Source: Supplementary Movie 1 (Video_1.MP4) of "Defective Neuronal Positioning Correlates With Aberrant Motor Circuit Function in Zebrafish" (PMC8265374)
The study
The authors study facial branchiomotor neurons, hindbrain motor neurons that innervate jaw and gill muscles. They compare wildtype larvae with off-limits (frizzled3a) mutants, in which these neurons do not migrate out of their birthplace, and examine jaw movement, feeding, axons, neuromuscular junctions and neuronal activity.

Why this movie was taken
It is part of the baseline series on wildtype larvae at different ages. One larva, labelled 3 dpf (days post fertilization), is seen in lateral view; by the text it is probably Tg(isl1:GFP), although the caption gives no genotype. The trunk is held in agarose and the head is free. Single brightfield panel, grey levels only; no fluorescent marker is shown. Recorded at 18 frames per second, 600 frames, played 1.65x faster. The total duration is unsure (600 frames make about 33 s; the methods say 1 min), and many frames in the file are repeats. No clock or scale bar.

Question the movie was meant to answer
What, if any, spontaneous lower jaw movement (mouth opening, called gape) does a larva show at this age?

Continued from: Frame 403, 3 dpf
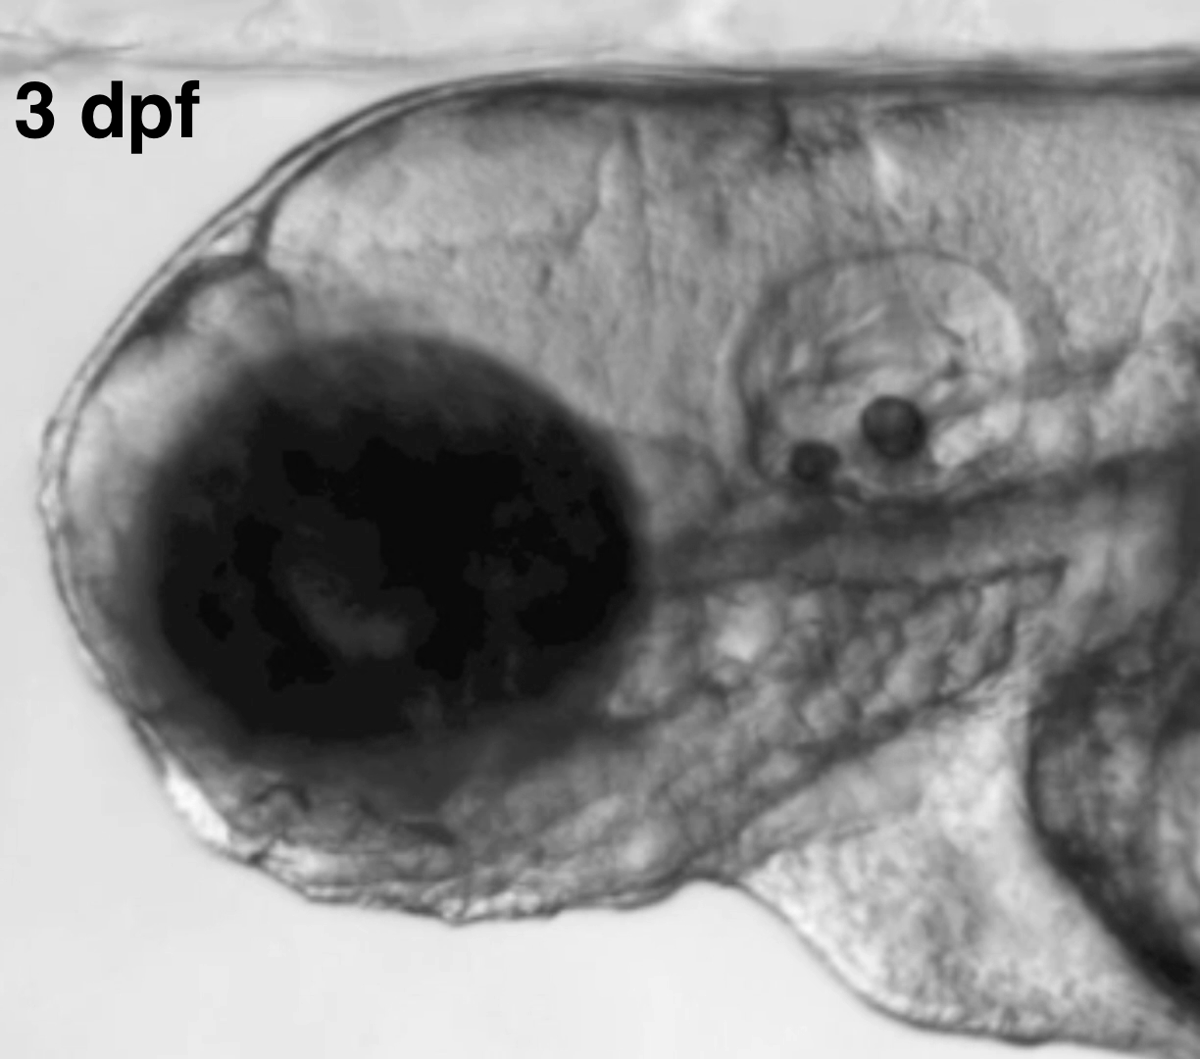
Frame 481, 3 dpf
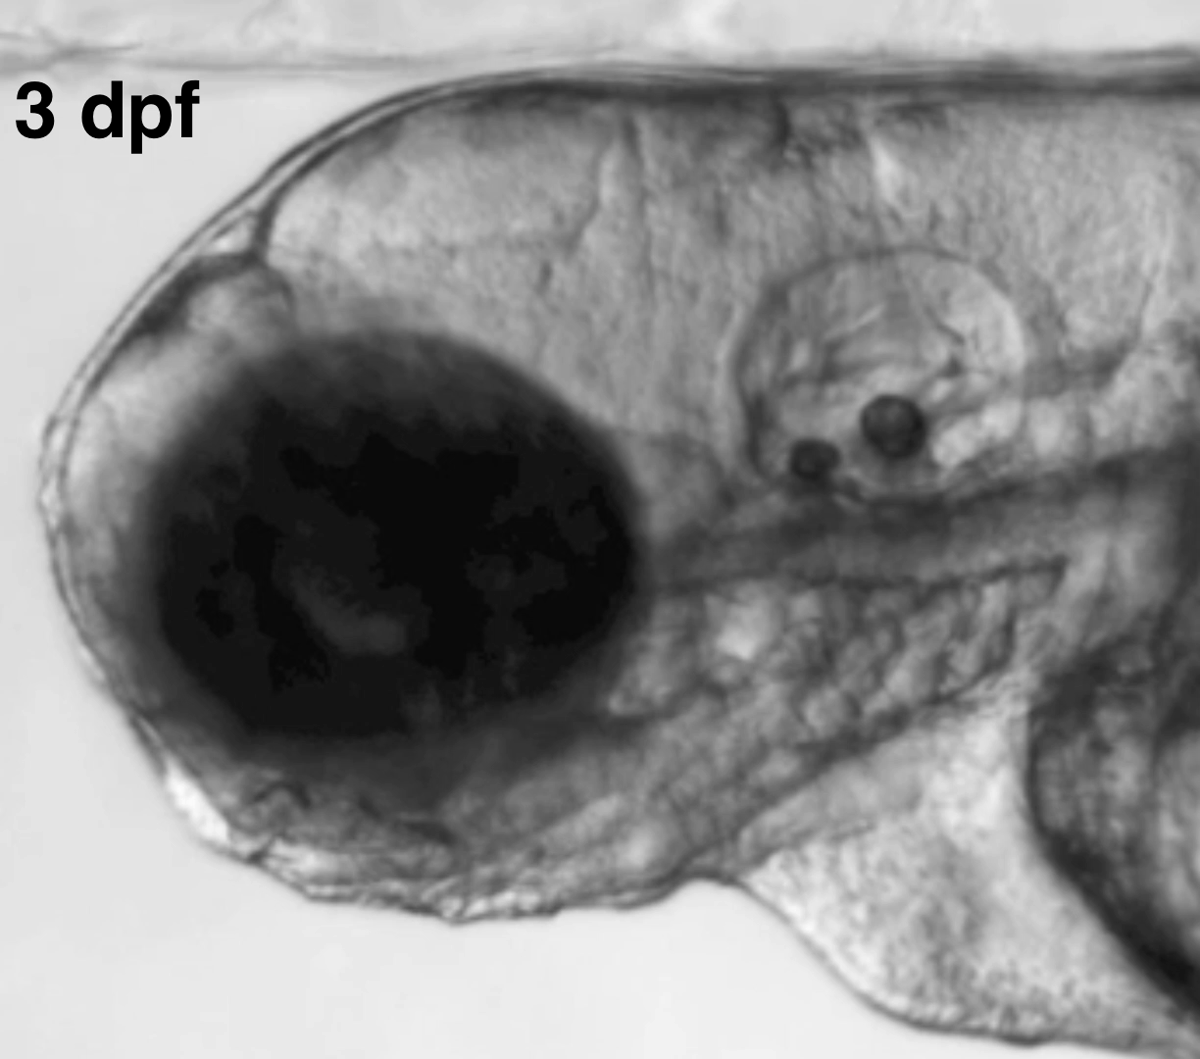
The larva rests for a little under a second, then makes five brief excursions before the end, still without gaping. In each, the mouth-floor folds and the dark sliver beside them fade, along with the outlines of cells behind the ear, while the otoliths and brain creases stay well defined. Every one is followed by the resting pose in the next new image. The interval ends at rest, with the eye lying very slightly more dorsal and rostral than before.

No displaced pose spans two new images here, so there is no need to invoke a sustained contraction; a repeated brief movement of about the same form explains all five. Their spacing, between about two thirds of a second and one second as sampled, could reflect repeated bursts of motor output to trunk, fin or mouth-floor muscle, some other rhythm undersampled by the recording, or outside disturbance. The slow dorsal creep of the eye continues underneath.

The mouth cleft stays closed and the ventral jaw edge does not drop at any sampled moment. Any branchiomotor firing is therefore still not visibly opening the jaw.

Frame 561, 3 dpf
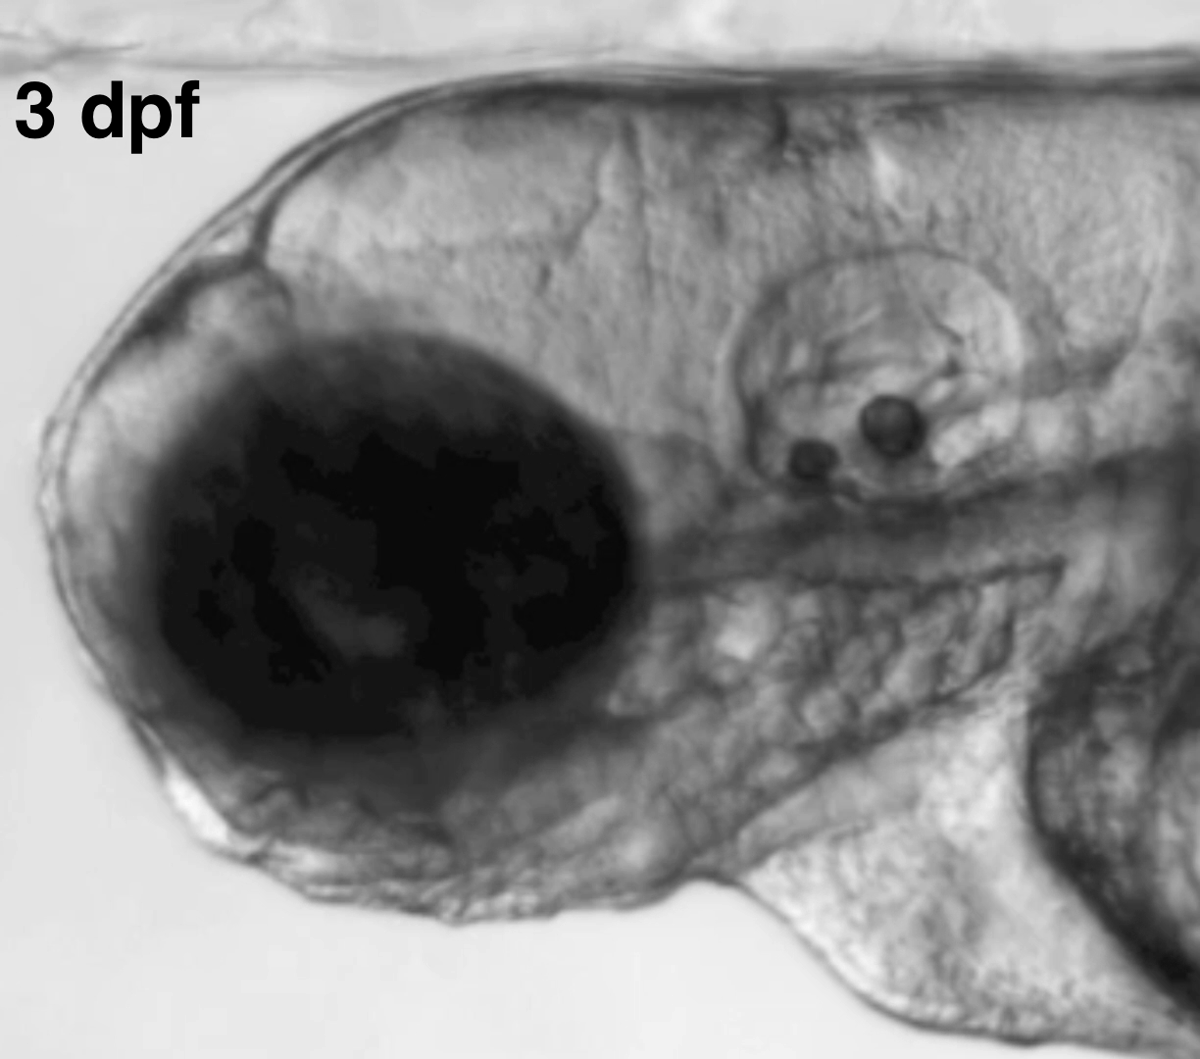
The larva makes five more excursions in about four seconds and ends partly displaced, still without gaping. Short rests of up to about half a second separate them, so it is never quiet for long. The mouth-floor folds and the dark sliver beside them fade each time, cells behind the ear lose definition, and the eye sits slightly more ventral, while the otoliths move very little and the ventral jaw edge does not drop.

Near the middle of the interval, during the return from an excursion, the whole visible larva, including the dorsal trunk outline, slips very slightly rostrally and stays there. That is a different event from the excursions, which reverse, and it probably reflects the body or its agarose shifting; whether the larva's own contractions pushed it is unknown.

The arch cells between ear and heart keep their arrangement, so nothing shows the arch muscles shortening independently. Late in the recording, the larva has still shown no mouth opening, so frequent spontaneous gaping is not evident in this 3 dpf animal. Brightfield cannot tell whether branchiomotor neurons are quiet or firing onto an immature jaw.

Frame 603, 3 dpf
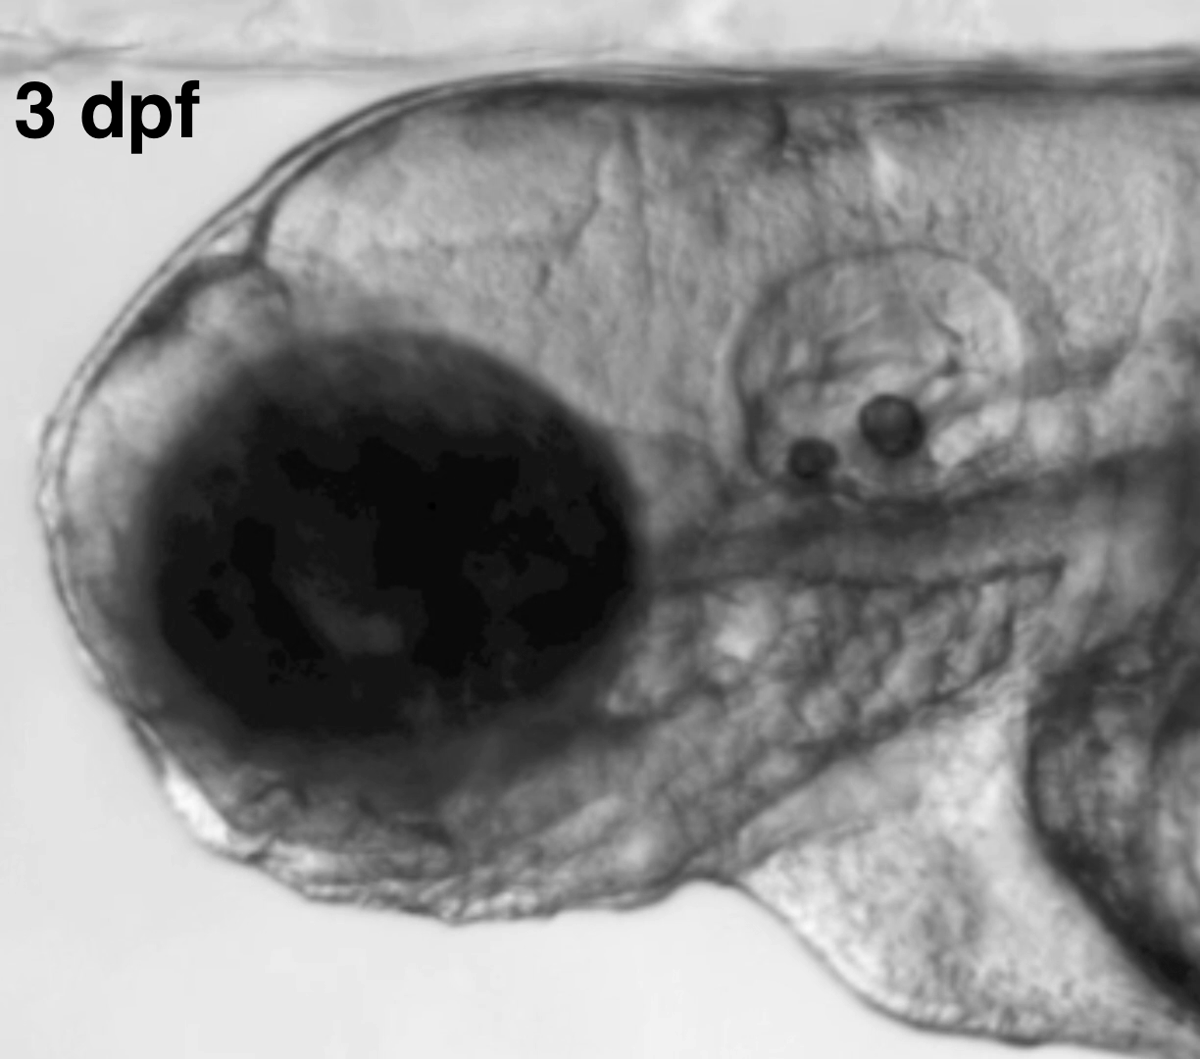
The larva returns from the excursion left unfinished, makes one strong brief excursion and a weaker one, and is slightly displaced again at the very end, without gaping. The mouth-floor folds sharpen, blur, sharpen, soften and sharpen once more before the final softening, and the tissue behind the ear dims in step. The movement is therefore still going on when the recording stops.

Eye, forehead, mouth floor and the tissue behind the ear change together, which fits movement of the free head rather than local jaw contraction. Trunk or fin contraction is never seen directly, and disturbance of the preparation could also move the head.

Across the sampled moments the mouth cleft never opens and the ventral jaw edge never drops, so this wildtype larva shows little or no spontaneous gaping at 3 dpf, though a very brief gape could fall between images. In other work, jaw opening first became reliable at 72 hours and grew much more frequent by 96 hours (PMC4601018). A sparse or absent gape at this age is therefore not surprising, and it could reflect rarely active branchiomotor neurons or an immature jaw. Separating these would need calcium imaging or electrical recording.

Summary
In zebrafish, hindbrain branchiomotor neurons drive pharyngeal arch muscles through acetylcholine release at neuromuscular junctions: trigeminal neurons mainly close the jaw, and facial neurons help lower it and pump the mouth floor. Here only jaw motion could report on that pathway.

The whole movie carries one time, 3 dpf, and lasts about 33 s if the stated frame rate holds; it contains only about a hundred different images, roughly three per second. From the first second to the last, the front of the larva's head made about 35 small excursions, roughly one per second as sampled, separated by rests of at most about 1.3 s. Nearly all were caught in a single image, so their duration and true rate are unknown. In each, the eye slipped ventrally by about one percent of its length or less, forehead skin and mouth floor blurred, the hind mouth floor lifted very slightly, and the tissue behind the ear dimmed, while the ear stayed nearly still. The source is not visible: trunk, fin or weak hyoid muscle, another body rhythm, or outside disturbance.

The resting pose also drifted. The upper edge of the eye crept dorsally by about two percent of the eye's length and the arches moved dorsally too, while the dorsal outline of the head held its height, as in a slow roll. Late on, the whole larva slipped very slightly rostrally.

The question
This larva showed no visible gape, so it performed little or no spontaneous jaw opening at 3 dpf. The same view does reveal gapes in companion movies: a 5 dpf larva drops its jaw widely once, and a 7 dpf larva opens its mouth rhythmically, a little more than once per second. Here the mouth stays closed and the ventral jaw edge never drops, at rest or during excursions. The answer is fairly clear for this animal but only partial for the age, because it is one larva, filmed briefly, and a brief gape could fall between images. Other work found jaw opening first reliable at 72 hours and much more frequent by 96 hours (PMC4601018). The cause is not answered: branchiomotor neurons could be silent, or firing too weakly or onto immature junctions, muscle or cartilage.

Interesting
1. The head repeatedly switches between two similar poses. I am confident of the movement, but not of its source or rhythm: it tends to alternate between successive images, and sampling three times a second could disguise a faster beat. Filming the whole animal at a high true frame rate, with heart and pectoral fins in view, then adding a neuromuscular blocker, would separate muscle, heart and disturbance.

2. The resting head slowly rolls while its dorsal outline stays at the same height. Settling in agarose or changing muscle tone could cause this, perhaps with some eye rotation. I am fairly sure of the shift and unsure of the mechanism. Tracking eyes and otoliths against beads in the agarose, in paralysed and unparalysed larvae, would help.

3. The mouth floor lifts slightly in the excursions but the jaw does not open. The protractor hyoideus mainly elevates the hyoid bars and also lowers the mandible (PMC2270811), so this could be an early, weak output of the branchiomotor circuit, or just the head tilting; the latter seems more likely because forehead and eye move too. Optogenetic stimulation of facial neurons at 3 dpf, with muscle calcium imaging, would test whether the jaw can already respond.

